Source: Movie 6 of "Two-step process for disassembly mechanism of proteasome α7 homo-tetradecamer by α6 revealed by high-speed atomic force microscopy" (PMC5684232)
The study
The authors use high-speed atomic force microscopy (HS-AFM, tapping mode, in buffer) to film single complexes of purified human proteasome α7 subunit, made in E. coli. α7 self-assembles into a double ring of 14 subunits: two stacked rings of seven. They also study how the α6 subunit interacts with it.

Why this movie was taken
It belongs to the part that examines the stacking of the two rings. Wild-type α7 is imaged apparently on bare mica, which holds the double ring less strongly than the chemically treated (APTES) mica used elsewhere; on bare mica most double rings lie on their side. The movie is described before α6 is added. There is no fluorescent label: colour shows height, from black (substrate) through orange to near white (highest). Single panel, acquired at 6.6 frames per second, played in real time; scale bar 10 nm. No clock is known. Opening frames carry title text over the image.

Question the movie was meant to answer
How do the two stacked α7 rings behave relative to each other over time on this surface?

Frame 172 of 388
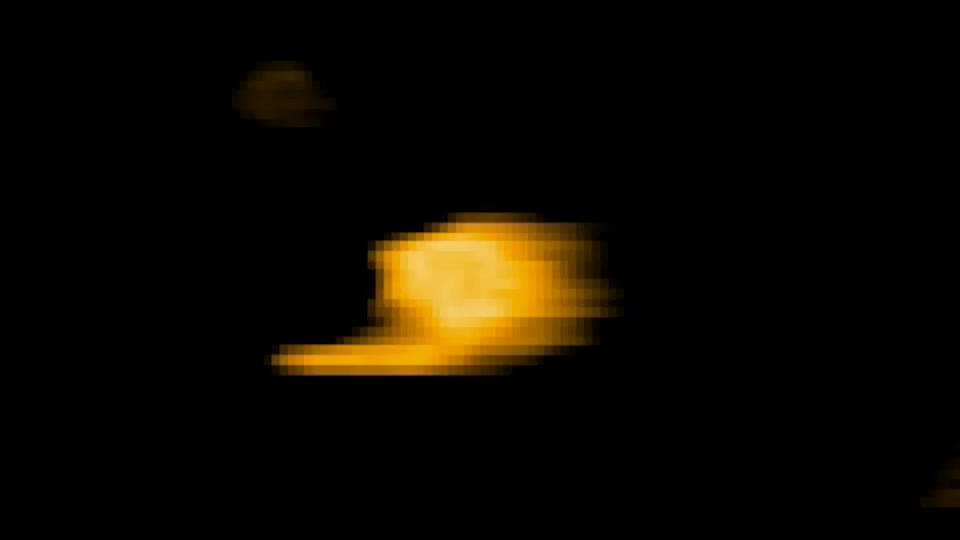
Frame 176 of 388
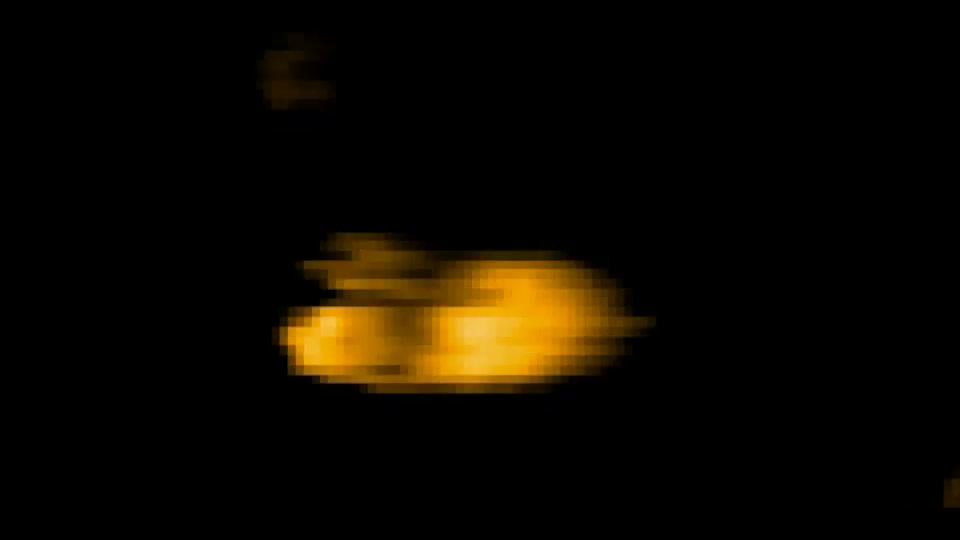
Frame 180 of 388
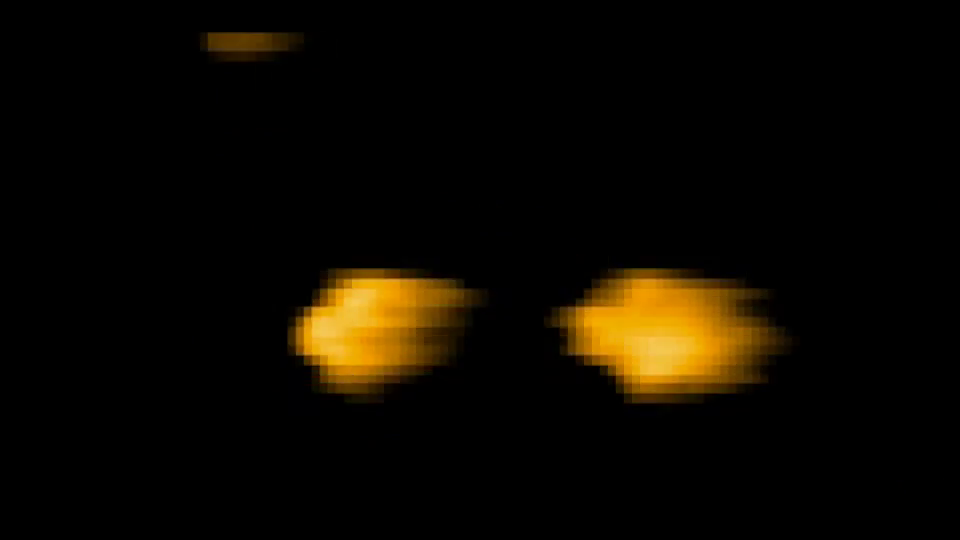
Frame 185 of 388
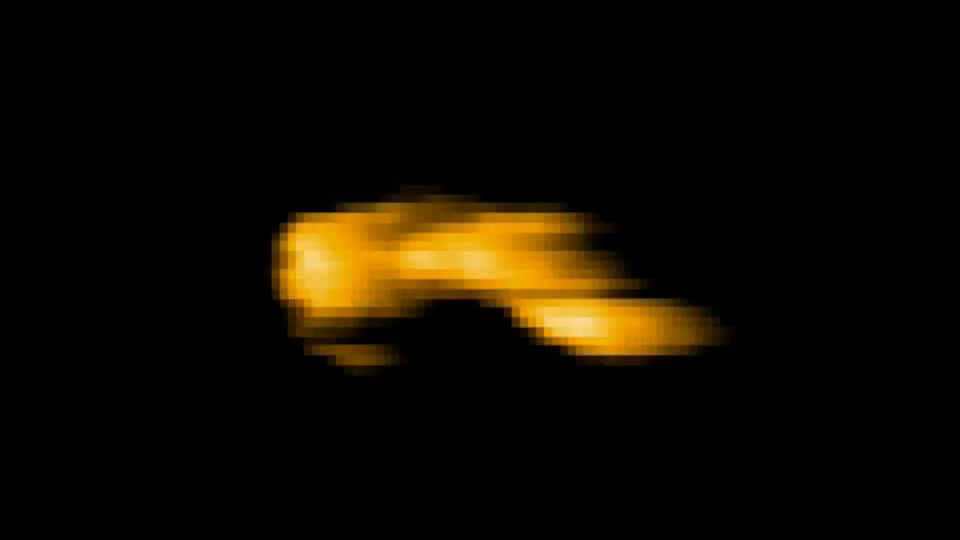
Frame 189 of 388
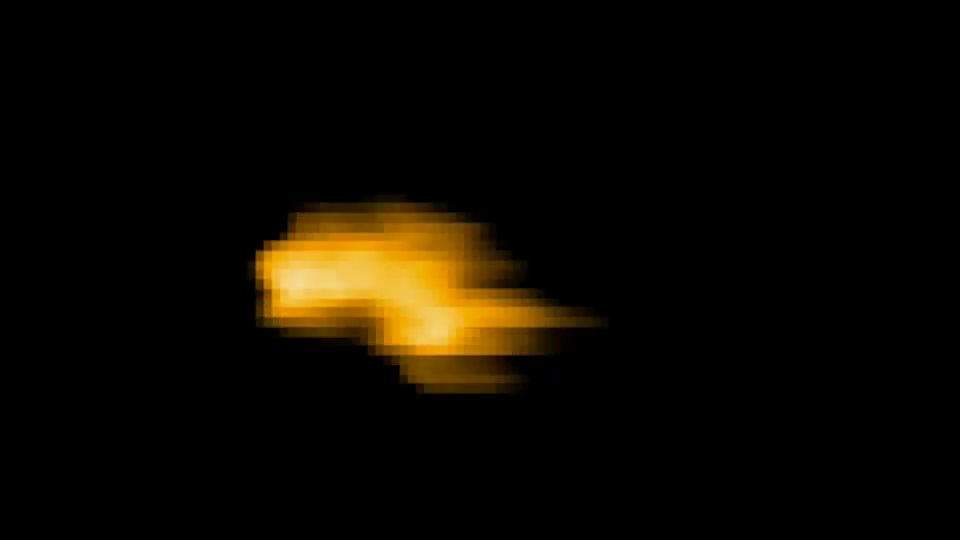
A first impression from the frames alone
A ring-sized part leaves its partner completely, then comes back and re-forms a compact pair. Seen: an opened body (176), two bodies about 22 nm apart with bare mica between them (180), renewed contact (185), oblique contact (189), then one compact body with two maxima (199). Inference: a non-covalent ring-ring interface broke fully and re-formed in under a second, while each part stayed compact. The title announces transient dissociation. The surprise is recapture from a distance larger than a ring diameter, where an escaping ring might be expected to diffuse away.

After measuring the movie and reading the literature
A protein double ring splits, then rejoins
In one film, a pair of stacked protein rings came fully apart for a single image and closed up again within about half a second, an event the authors themselves report; its cause is untested here.

The event is real, but it is one event: one full separation, in 1 of 69 scans of one complex. What caused it is untested, because no force or scan-rate series exists.

The movie holds each scan for about 4.5 video frames, so the 24 frames are six scans and separation lasts one, 0.15 s. Two compact bodies then lie 21.6 nm apart with a 5.7 nm strip at background between them. They share the same scan lines, so the probe crossed both on each pass; one ring caught twice would not look like this. A volume proxy from colour divides 43:57. The sum is 98% of neighbouring compact scans but 92% of all 62, 1.8 standard deviations low. That fits two single rings without proving it.

The return is less clean than described. The next scan has a larger apparent volume than all 62 compact scans, so a ring probably moved during imaging. By 0.45-0.6 s the body is compact again.

Elsewhere, none of five movies shows a full gap and return. The other wild-type film without alpha6 wobbles, 0 of 68 scans; cross-linked rings give 0 of 289, though alpha6 is present; hits in the alpha6 films, 1 of 233 and 2 of 361, are touching bodies. On APTES mica the halves stay apart in 3 of 3 scans after splitting. Supplementary Fig. 3b shows two further excursions in another complex.

None of this is new. The source says double rings sometimes dissociate completely and reassemble, cites this movie, and explains recapture by confinement to the surface. That answers the reader's surprise: a ring on mica has not escaped into solution. The authors blame the tip, since neutron scattering found no ring exchange in solution, for 14 h in an earlier report, and HS-AFM tips can break stronger bonds. I tested one prediction, alignment with the scan axis. The split lies within 2 degrees of it, but the intact complex already lies within 20 degrees in 62 of 62 scans and within 10 in 56, so this says nothing about cause.

One detail remains open. Both lone bodies are far taller than a flat ring should be, as if upright, yet their height proxy is below all 62 compact scans, and the loose ring in Supplementary Fig. 3b looks low both times. One uncalibrated scan cannot settle that. Nearest paper: the source itself; only the measured distances and ratios are added.

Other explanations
1. One ring imaged twice at scan 180: about 0.03; both bodies share scan lines and the sum is not inflated. It probably does affect scan 185.
2. Returning body is a different alpha7 ring: about 0.08. The next scan shows material between the two positions and nothing else bright enters, but the view is only about 70 by 37 nm; a wider scan is not available.
3. The pieces are not two whole rings (fragments, or loss of material): about 0.08. The 43:57 split and the 0.92-0.98 sum fit two rings but heights are uncalibrated.
4. Splice or repeated frames: about 0.01; the hold pattern is regular.
As to cause, spontaneous thermal opening without the tip is left at about 0.5: wobbling is said to persist when the interface is perpendicular to the scan direction (Fig. S3a), but absence of ring exchange in solution speaks against frequent full separation.

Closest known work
Nearest: PMC5684232 (the source, opened): same movie, event and interpretation, including two-dimensional recapture. Left as new: only numbers (21.6 nm, 0.15 s, 43:57, sum 0.92-0.98) and a one-scan hint that the lone rings are upright.
PMC4677347 (opened, passages): alpha7 double ring disassembled by alpha6; cites neutron scattering with no detectable ring exchange for 14 h. Differs: bulk solution.
PMC8123668 (opened, passages): cryo-EM conformations of the fluctuating double ring, citing the source for wobbling; no separation and return in the passages read.
PMC7496922 (opened, passages): HS-AFM tip disrupts streptavidin-biotin at gentle settings and discusses lateral forces; different system, makes tip breakage plausible.
PMC6539845 (abstract only): alpha4 as well as alpha6 disrupts the ring pair.

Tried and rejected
Rejected on re-check: the idea that alignment with the fast-scan axis points to the tip; the intact complex lies along that axis in all 62 compact scans within 20 degrees. Narrowed: "same height as the intact complex"; it is the lowest of all. Narrowed: volume balance of 98%, which used 11 neighbouring scans; it is 92% against all 62.
First areas used a wrong scale, having caught the bar's text label; re-measured in a check and redone in checks. Two-body hits in Movies 7 and 9 were viewed and rejected as touching bodies. K-means distances in scan 172 and in compact scans are nominal.

